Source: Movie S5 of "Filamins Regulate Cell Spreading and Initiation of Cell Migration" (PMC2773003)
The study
Filamins are large actin-binding and actin-crosslinking proteins. The authors lower filamin levels in cultured human cells, by shRNA knockdown or by induced protein degradation, and use time-lapse imaging to test what filamins do in cell spreading and random migration.

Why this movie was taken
Most of the work uses HT1080 fibrosarcoma cells; this movie is from the same type of assay in Jurkat cells, an immortalised human T lymphoblast line. Wild-type cells and cells stably carrying shRNA against filamin A and filamin B (FLNabKD) were mixed in one dish coated with 10 µg/ml fibronectin. Unattached cells were washed away (20 min after plating in the caption, 30 min in the methods). Phase-contrast imaging (10× objective) began 1 h after plating, one frame every 5 min for 5 h; the printed clock runs from 0 to 300 min. At the end the field was imaged in fluorescence: the knockdown cells express GFP, wild-type cells do not. Knockdown cells are outlined at the end. Scale bar 20 µm; the authors take the cell radius as about 9 µm.

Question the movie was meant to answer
How do wild-type and filamin A/B knockdown Jurkat cells compare in their movement on fibronectin over 5 h?

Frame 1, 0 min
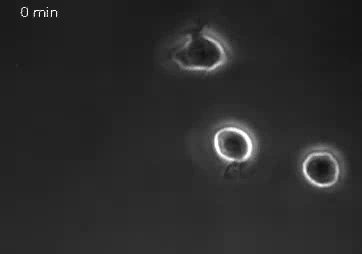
Jurkat T lymphoblasts are settling on fibronectin, which lymphoid cells are known to grip mainly through the integrins α4β1 and α5β1. To crawl, such a cell pushes out an actin-filled front, anchors it through integrins linked to actin by talin and other adaptors, and pulls up its rear by myosin contraction. Filamins crosslink actin into a stiff but flexible cortical network and also bind integrin β tails, where they can compete with talin. Losing filamins A and B could therefore weaken protrusion and traction, or free integrins and change adhesion; other crosslinkers might also compensate. Mixing both genotypes in one dish gives them the same substrate and medium.

One hour after plating, the three cells are at different stages of engagement. The uppermost cell is partly flattened and irregular, with thin, dark extensions breaking its bright phase halo on two sides, so it is probably protruding against the substrate. The middle cell keeps a tall, rounded body but extends one small, thin lamella-like process from its edge. The third is round with no clear protrusion, though having survived the wash it is probably at least weakly attached. Genotype cannot be read yet, since GFP is imaged only at the end, and one frame cannot show migration.

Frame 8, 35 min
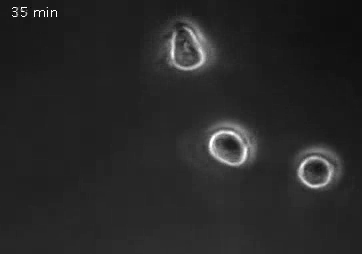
Two of the three cells are actively protruding, but neither keeps one front long enough to travel far. The upper cell gathers its extensions into a single drawn-out end pointing away from the middle cell by 10 min, flips to a dark, forked foot on nearly the opposite side at 15, and is back at the first pole by 20. It rounds up by 25 min, stretches along a different axis with a pointed tip at 30, and by 35 min has turned back again. Its net shift is well under one cell diameter. The likely cycle is actin-driven extension, weak integrin anchorage, then myosin-driven retraction before a stable front forms.

The middle cell puts out a thin process from one side at 10 min, a flat, lobed foot from its lower edge at 20, and thin processes from opposite sides at 25, withdrawing each within about 5 to 10 min while its body stays in place. The third stays round and shows no protrusion. These two cells shift slightly together, most likely stage drift rather than crawling. So protrusion alone is not producing migration here, and genotype is still unknown.

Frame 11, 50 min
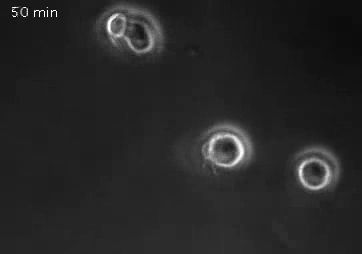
The upper cell has now polarised and crawls, moving about one and a half cell diameters (nearly 30 µm) away from its neighbours in 15 min. It moves little until 40 min, when its body tapers to a point; the body then follows in roughly that direction, fastest between 40 and 45 min, with a thin extension still ahead. This suggests that one front finally anchored well enough for actin protrusion and myosin contraction to carry the body forward. Drift is unlikely, since the other two cells barely move. At 50 min a waist separates a small, bright, rounded lobe at the front from the larger body. The lobe may be a bleb-like, pressure-driven bulge or a thick pseudopod. Filamin-deficient melanoma cells bleb heavily, but one lobe cannot reveal genotype.

The middle cell stays in place, extending a process toward the third cell at 40 min, losing it by 45, then protruding on the opposite side. The third stays round.

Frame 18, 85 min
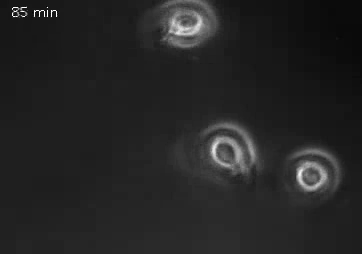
The upper cell is motile but does not hold a direction: the front that carried it outward collapses, and it later crawls back. The rounded lobe is gone by 55 min, taken back into an angular body with pointed corners, so it was a transient bulge or pseudopod. The cell reshapes with little net travel until 60 min, moves about half a diameter outward by 70, then lengthens on a new axis. Between 75 and 85 min it reverses, covering about 30 µm in 10 min. Its adhesions probably release readily, letting actin protrusion and myosin contraction repolarise it within minutes.

The middle cell keeps remaking protrusions around its edge, ending with a taper toward the third cell, yet its body stays put. It lacks a lasting front, or perhaps cannot release its anchorage. The third cell stays round and stationary. All three outlines thicken together, probably a focus change rather than spreading. Genotype remains unknown.

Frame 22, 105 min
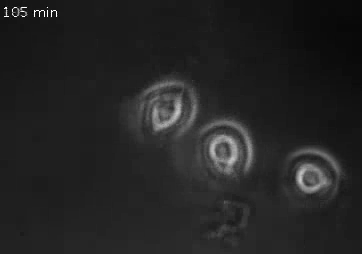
The upper cell has stabilised its new front and crawls persistently, covering about 50 µm in 20 min since reversing, so it can hold a direction once polarised. It travels in bursts. A pointed front forms by 90 min and the body jumps about one diameter by 95. The cell then stretches to roughly twice its usual length at 100, its body advancing less. By 105 the rear has pulled in by about 20 µm while the front has moved further. The front probably grips while rear adhesions hold, until myosin contraction detaches them. It is now beside the middle cell, without visible contact.

The middle cell remains in place, putting out a small knob toward the upper cell at 90 min, a thin process on another side at 100 and a short taper below at 105, so its fronts still fail within minutes. The third cell shows its first convincing protrusion at 105, a short point facing away from the middle cell. It is probably alive and cortically active, but not migrating. Genotype remains unknown.

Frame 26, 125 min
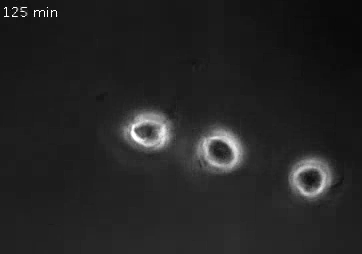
The upper cell loses its persistence beside the middle cell, pauses while it tests new fronts, then resumes crawling on a path that skirts its neighbour. From 105 to 115 min its body shifts only slightly, even backwards, as a broad, dark extension on its far side gives way by 115 to a sharp tip pointing toward the middle cell. By 120 it has stretched along another axis and moved about one diameter; by 125 it is more compact and a few micrometres farther from its neighbour. Actin protrusion probably continued during the pause, with traction resuming once one front anchored. Brief contact through an unresolved process might have turned it, but this cell has also reversed far from any neighbour.

The middle cell elongates and rocks by a few micrometres, without net migration. The third withdraws its short point by 110 and stays in place. All three rims change together at 125, indicating refocusing rather than shared rounding or spreading. Genotype remains unknown.

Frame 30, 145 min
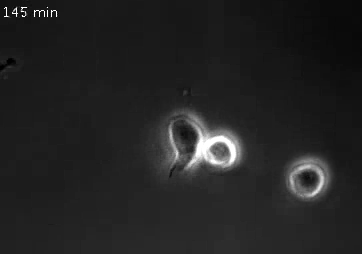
The upper cell has turned back into its neighbour, so the skirting path I described at 125 min did not last, and it now builds a new front beside the point of contact. It first retracts: at 130 min it alone rounds up and brightens, probably through cortical myosin contraction. By 135 it has stretched to about 30 µm, with a pointed front reaching the middle cell's edge. By 140 this front has gone and a thin, broad one opens roughly at right angles, forking into two prongs by 145. Its body has advanced about one diameter in 20 min. Contact may have steered actin assembly to a free edge, but this cell also turned without contact earlier.

The middle cell tapers briefly toward it at 130, then by 145 becomes compact and bright. The third cell does not brighten, so this is probably real rounding with weakened spreading, though overlapping halos exaggerate the contact. The third cell stays in place. Genotype remains unknown.

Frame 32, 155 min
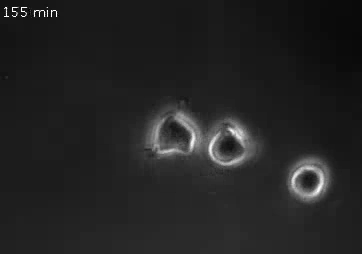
The upper cell's contact with its neighbour is brief and leaves no lasting bond, so any cell-cell adhesion is weaker than the pull of its own cytoskeleton. At 150 min its forked front has collapsed, and the cell has moved about 12 µm and bent into a crescent against the middle cell, with a blunt end curling around that cell's lower side. By 155 it has pulled back about 15 µm, leaving a clear gap and a broad, angular body with a concave lower edge between two corners, probably cortex pulled taut between adhesions. A thin process at the far corner may start a new front. Contact could have triggered this retreat, though this cell also reverses when alone.

The middle cell has darkened and flattened again by 150, too quickly for its rounding to have been mitosis or death. It then holds a process on its upper side, shifting only about 4 µm overall. The third cell stays round and in place. Genotype remains unknown.

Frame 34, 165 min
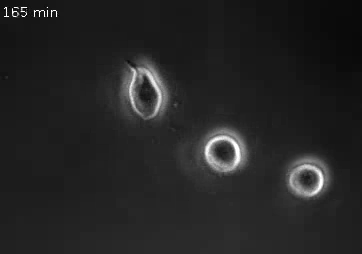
The upper cell repolarises away from its neighbour and crawls about 25 µm in 10 min, one of its faster runs. By 160 min a broad, dark front without a bright rim has opened from its upper side, joined by a narrow waist to a rounder rear body. That look fits a thin, flattened, well-anchored protrusion more than a pressure-driven bleb. By 165 the body has moved into and past the place the front occupied, the waist is gone, and the cell is a spindle with a tapered rear and one thin spike ahead. Myosin contraction probably pulled the rear forward against that anchored front. The corner process I suggested at 155 did not become the front.

The middle cell withdraws its upper process and rounds up by 160, putting out only a faint, thin process on its lower side that is gone by 165. It shifts about 4 µm, so its fronts still fail to move it far. The third cell stays round and in place. Genotype remains unknown.

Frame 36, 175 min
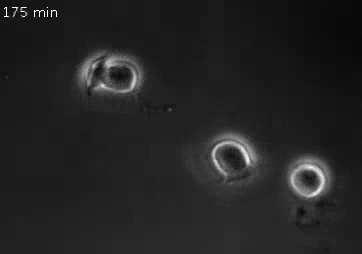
The upper cell keeps crawling away from its neighbour but steers as it goes, replacing one front with another instead of reversing. By 170 min the thin spike has become a thicker, dark process and the body has advanced only about 5 µm. By 175 that process is gone, and a broad, dark, flattened front with two corners has opened roughly a quarter-turn to one side, while the rounded body has moved another 10 µm or so. As at 160 min, a wide front precedes a compact body, so actin assembly over a broad edge, with enough integrin anchorage, probably drives its faster steps.

The middle cell is no longer quiescent: by 170 it extends a stout, forked process on its upper side toward the third cell, then by 175 withdraws it and opens a broad, dark edge on its lower side. Its body shifts about 5 µm toward the third cell, which stays round and in place, so this is unlikely to be drift. It can therefore build sizeable fronts, but each is lost before it carries the body far. Genotype remains unknown.

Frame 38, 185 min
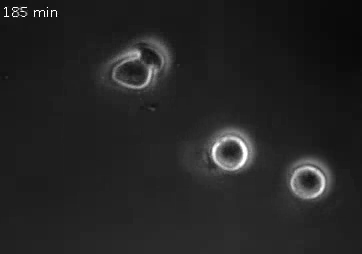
The upper cell abandons its broad front within 5 min and repolarises almost to the opposite side. By 180 min that front has collapsed into thin, dark prongs and the rounded body has gained only about 2 µm. By 185 a new dark, lobed front joined by a waist has opened on the other side, and the body has shifted about 8 µm back. This weakens my suggestion at 175 that a broad front drives a fast step: it must also stay anchored, and that one probably lost integrin grip or actin support before myosin could pull the body forward. A thin strand with a bright bead at its end trails behind the original front at 175 and 180, and the bead is drawn about 10 µm toward the cell by 185 as the strand shortens. It is probably a retraction fibre or membrane tether being reeled in, although a clinging particle is possible.

The middle cell withdraws its lower edge and is round and bright by 185, with a faint process at most and about 3 µm of shift. The third stays in place, showing only a tiny, transient point at 180. Genotype remains unknown.

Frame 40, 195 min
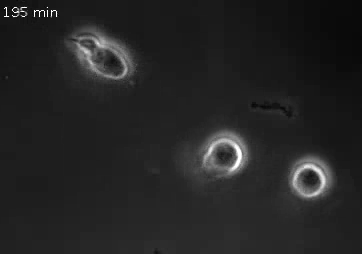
The upper cell drops another front, repolarises twice and then crawls away from both neighbours, so its polarity is still short-lived. By 190 min the lobed front of 185 has been drawn back into a lemon-shaped body, leaving only a small dark stub there, and a dark tip has formed at the opposite end. By 195 it has swung about a quarter-turn: the main body has moved about 10 µm in 5 min behind a small waisted lobe with a thin spike ahead. The tip at 190 did not become this front, so competing actin-rich protrusions probably form until one gains enough integrin grip for myosin to haul the body after it. The bright bead comes along and sits just behind the rear at 195, as expected if it is tethered to the cell.

The middle cell opens a short, waisted fan with thin spikes toward the third cell at 190. By 195 it has withdrawn the fan and spread a faint, thin edge on the opposite side, while its body shifts only about 3 µm. Its actin protrusion works, but its polarity does not last. The third cell stays round and in place. Genotype remains unknown.

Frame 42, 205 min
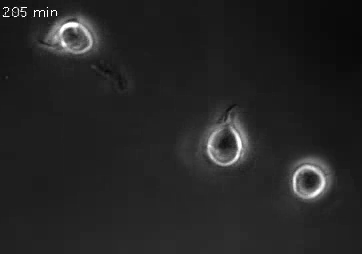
The upper cell completes its outward step, then stalls as it swaps fronts. By 200 min its body has advanced about 15 µm into the place of the waisted lobe seen at 195, with a new broad, dark front opening ahead, so that lobe was probably anchored well enough for myosin to pull the rear forward. By 205 the front is gone and the body, rounder and brighter, has gained only about 4 µm. A thin, spike-tipped fan now spreads from another side. The bead that followed the cell until 195 is no longer visible, so its tether has probably been reeled in or shed. The longer dark strand now approaching the cell is separate, unattached debris that has drifted past the middle cell.

The middle cell extends a dark, rounded lobe on the side facing the third cell at 200. By 205 it has replaced it with a thin process on its upper side, and its body tapers and moves about 6 µm that way, so this protrusion may be taking some traction. The third cell stays round and in place. Genotype remains unknown.

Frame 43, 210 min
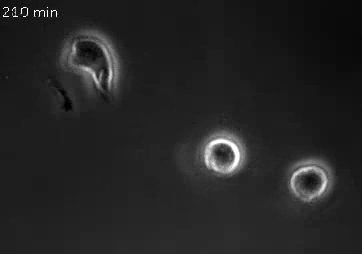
The upper cell reverses again: it abandons the fan and commits to a front on nearly the opposite side, facing back toward the middle cell. The spike-tipped fan of 205 min is gone, and the rounded body has become a curved, comma-shaped cell about 35 µm long, tapering to a dark tip. Its body has already moved roughly 10 µm that way. Its darker interior and thinner rim suggest real flattening, since the other two cells stay bright-rimmed. Actin assembly at the new tip, with enough integrin grip, probably draws the cell out while the broad rear still lags. The bright line within the taper could be a fold or a split between two prongs. The dark strand has moved almost 30 µm without the cell, so it is very likely debris.

The middle cell withdraws its upper process, rounds up and slips back about 5 µm, so any traction suggested at 205 was not held. The third cell stays round and in place. Genotype remains unknown.

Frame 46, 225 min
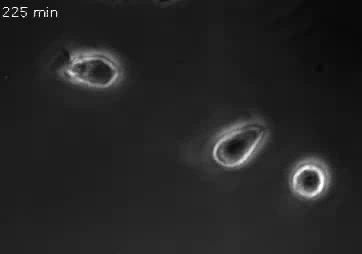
The upper cell follows its 210 min front, then turns back, so committing to a direction again lasts only minutes. By 215 it is a spindle led by a dark tip and has advanced about 10 µm toward the middle cell. By 220 it slows, with a hooked tip and a competing broad process on one side. By 225 both are gone and the elongated body has retreated about 12 µm, reversing without contact. The dark patch at its new outer tip may be a flattened front, though debris is drifting through this field.

The middle cell protrudes more vigorously and now gains some ground. It stretches to about 35 µm by 215, its taper ending in two thin spikes, but rounds up by 220 with a small, dark lobe below. By 225 it is a teardrop, shifted about 9 µm toward its new taper, so this front probably has enough integrin grip for myosin to pull the body. Whether it holds is unclear. The third cell stays round and in place. Genotype remains unknown.

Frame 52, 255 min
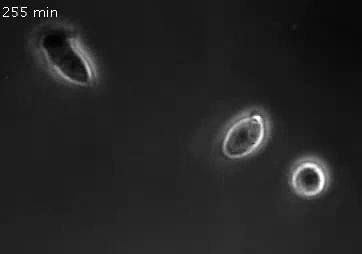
The upper cell takes one more outward step, spends about 20 min rounded while trying front after front, then finally flattens one. By 230 min its body has moved about 12 µm into the area of the dark patch seen at 225, so that patch was more likely a front than debris. From 230 to 250 it stays bright and nearly stationary while thin spikes and small fans appear around its edge, each gone or replaced within about 5 min. Protrusion therefore continues, probably without enough integrin grip to spread the body. By 255 it is dark and about 35 µm long, with a broad front facing away from its neighbours. The rear tip has hardly moved, so this is extension before retraction.

The middle cell keeps its front at much the same end until about 245, its longest-lived polarity so far, yet gains only about 6 µm. Slow rear release or weak traction could explain this. The third cell stays round and in place. Genotype remains unknown.

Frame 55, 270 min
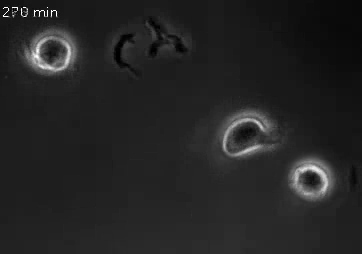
The upper cell turns its extension into a single step, then loses its front and stalls again. By 260 min its rear tip has pulled in by about 14 µm and the rounding body has moved about 9 µm outward. The 255 min front has shrunk to a dark stub, so myosin contraction probably released the rear while integrin grip at the front was already failing. A short taper on another side at 265 goes nowhere. By 270 the cell is round and bright, back by about 4 µm, with only a faint frilled edge facing away from its neighbours.

The middle cell instead steers a front: a broad, dark edge appears on its upper side at 260, then protrusion shifts round stepwise to face the third cell by 270. Its rear stays in place, so it stretches without migrating. Dark debris drifts past at 265 and partly obscures that intermediate process.

The third cell stays in place, though its rim becomes slightly uneven, perhaps from weak cortical activity. Genotype remains unknown.

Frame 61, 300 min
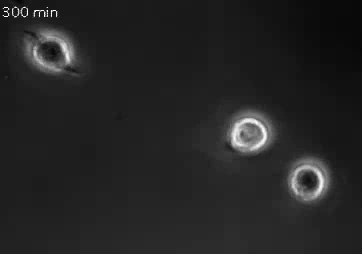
The upper cell ends the phase-contrast run still polarising but gaining no net ground. It stays round and bright until 280 min, then draws out by 285 into a teardrop about 30 µm long with a dark tip facing away from its neighbours. By 290 that tip has widened into a forked front and the body has followed by about 10 µm. The front is gone by 295 as the cell rounds and pulls back, and by 300 it is near its 270 min position with thin spikes at opposite poles. Probably the front's integrin grip gave way under myosin tension, and two competing actin protrusions replaced it.

The middle cell again shifts its front every 5 min or so, ending round with a small stub and only about 3 µm of net movement. The third stays in place. The cells differ mainly in turning protrusion into travel, but no outline yet identifies the knockdown, and three cells cannot establish a filamin effect.

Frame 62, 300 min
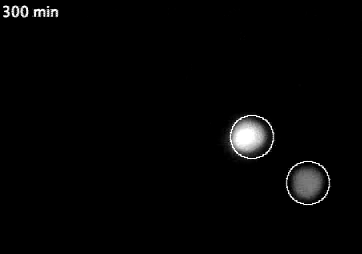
The GFP image finally assigns genotype: the middle and third cells are filamin A/B knockdowns, while the upper cell has no detectable GFP and is therefore wild type. The only cell that crawled repeatedly thus has normal filamins. Of the knockdowns, the third never left its place; the middle one made no lasting displacement for about 210 min, then crept about one cell diameter. Its mostly short-lived fronts suggest that filamin loss spares actin protrusion but impairs or delays its conversion into travel, probably through weaker coupling of the actin network to integrins or a cortex that transmits myosin force poorly. In HT1080 cells, losing both filamins is reported to impair the initiation of migration [PMC7714767]. Excess adhesion seems less likely in such rounded cells, but is not excluded, since lowering filamin A raises adhesion of myeloid leukaemia cells to fibronectin [PMC7714767].

The middle cell's GFP is much brighter than the third's, yet it was the more active, so GFP brightness does not predict immobility here and does not measure remaining filamin. The third cell's retained GFP supports an intact membrane, though poor health could still explain its inactivity. The bright, bleb-like lobe at 50 min belonged to the wild-type cell. The middle cell's waisted lobes at 20, 200 and 220 min looked thin and dark, more like flat protrusions than blebs, so filamin-deficient blebbing is not evident, although brief blebs could fall between frames. One wild-type and two knockdown cells illustrate a defect rather than prove it.

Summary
Jurkat cells crawl on fibronectin by extending actin-filled fronts, anchoring them through integrins and contracting the rear with myosin. Genotype was revealed only at the end: GFP marks the middle and third cells as filamin A/B knockdowns, and the upper cell is wild type. The wild-type cell first lost its fronts within minutes, then crawled from about 40 min. It ran about 50 µm between 85 and 105 min, touched its neighbour from about 135 to 150, pulled clear by 155 and crawled away. After that it reversed or stalled repeatedly, spending 230–250 almost stationary while testing new fronts.

The middle knockdown cell protruded throughout but made no lasting displacement for about 210 min. It then crept about 18 µm by 300 min, mostly behind a front kept at much the same end from about 225 to 245. The third cell stayed round, with only rare small points. The integrins, actin and myosin were not imaged, so anchorage and contraction are inferred from shape and movement.

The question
The movie answers partly. A fixed speck on the dish shifts with the third cell until about 130 min and then stops, so the third cell's roughly 9 µm shift is stage drift. With drift removed, the wild-type cell lies about 43 µm from its start at 125 min and about 71 µm at 300. The middle knockdown cell ends about 18 µm away, nearly all gained after 210 min, and the third about 1 µm away, within error. The typical 5-min step is about 6.6 µm for the wild type, 1.9 µm for the middle cell and 0.7 µm for the third, which sets the noise level. These distances assume the authors' 9 µm cell radius, because no scale bar is visible; the ratios do not depend on it. The 0, 125, 210 and 300 min frames show the movement, and the GFP frame gives genotype. The contrast fits impaired or delayed migration after filamin loss, as reported for HT1080 cells lacking both filamins [PMC7714767], but one wild-type and two knockdown cells cannot establish it.

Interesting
First, the middle knockdown cell protruded for about 210 min without lasting travel, then crept one cell diameter, so filamin loss may spare actin assembly but delay or weaken its link to traction. The observation is firm, the mechanism a guess. Traction-force imaging with labelled actin, and rescue with filamin that can or cannot bind integrins, would test it.

Second, the two knockdown cells differed: the brighter one was far more active. Residual filamin, cell health or ordinary variability could explain this, and GFP brightness need not report knockdown depth. The difference is clear, its cause unknown. Filamin immunostaining of the same cells after tracking, plus a viability dye, would separate these.

Third, the wild-type cell bent around its neighbour at 150 min, pulled back by 155 and crawled away by 165. Contact may have redirected its polarity, but it also reversed when alone, so confidence is low. Comparing turning rates with and without contact across many wild-type and knockdown pairs would test this.

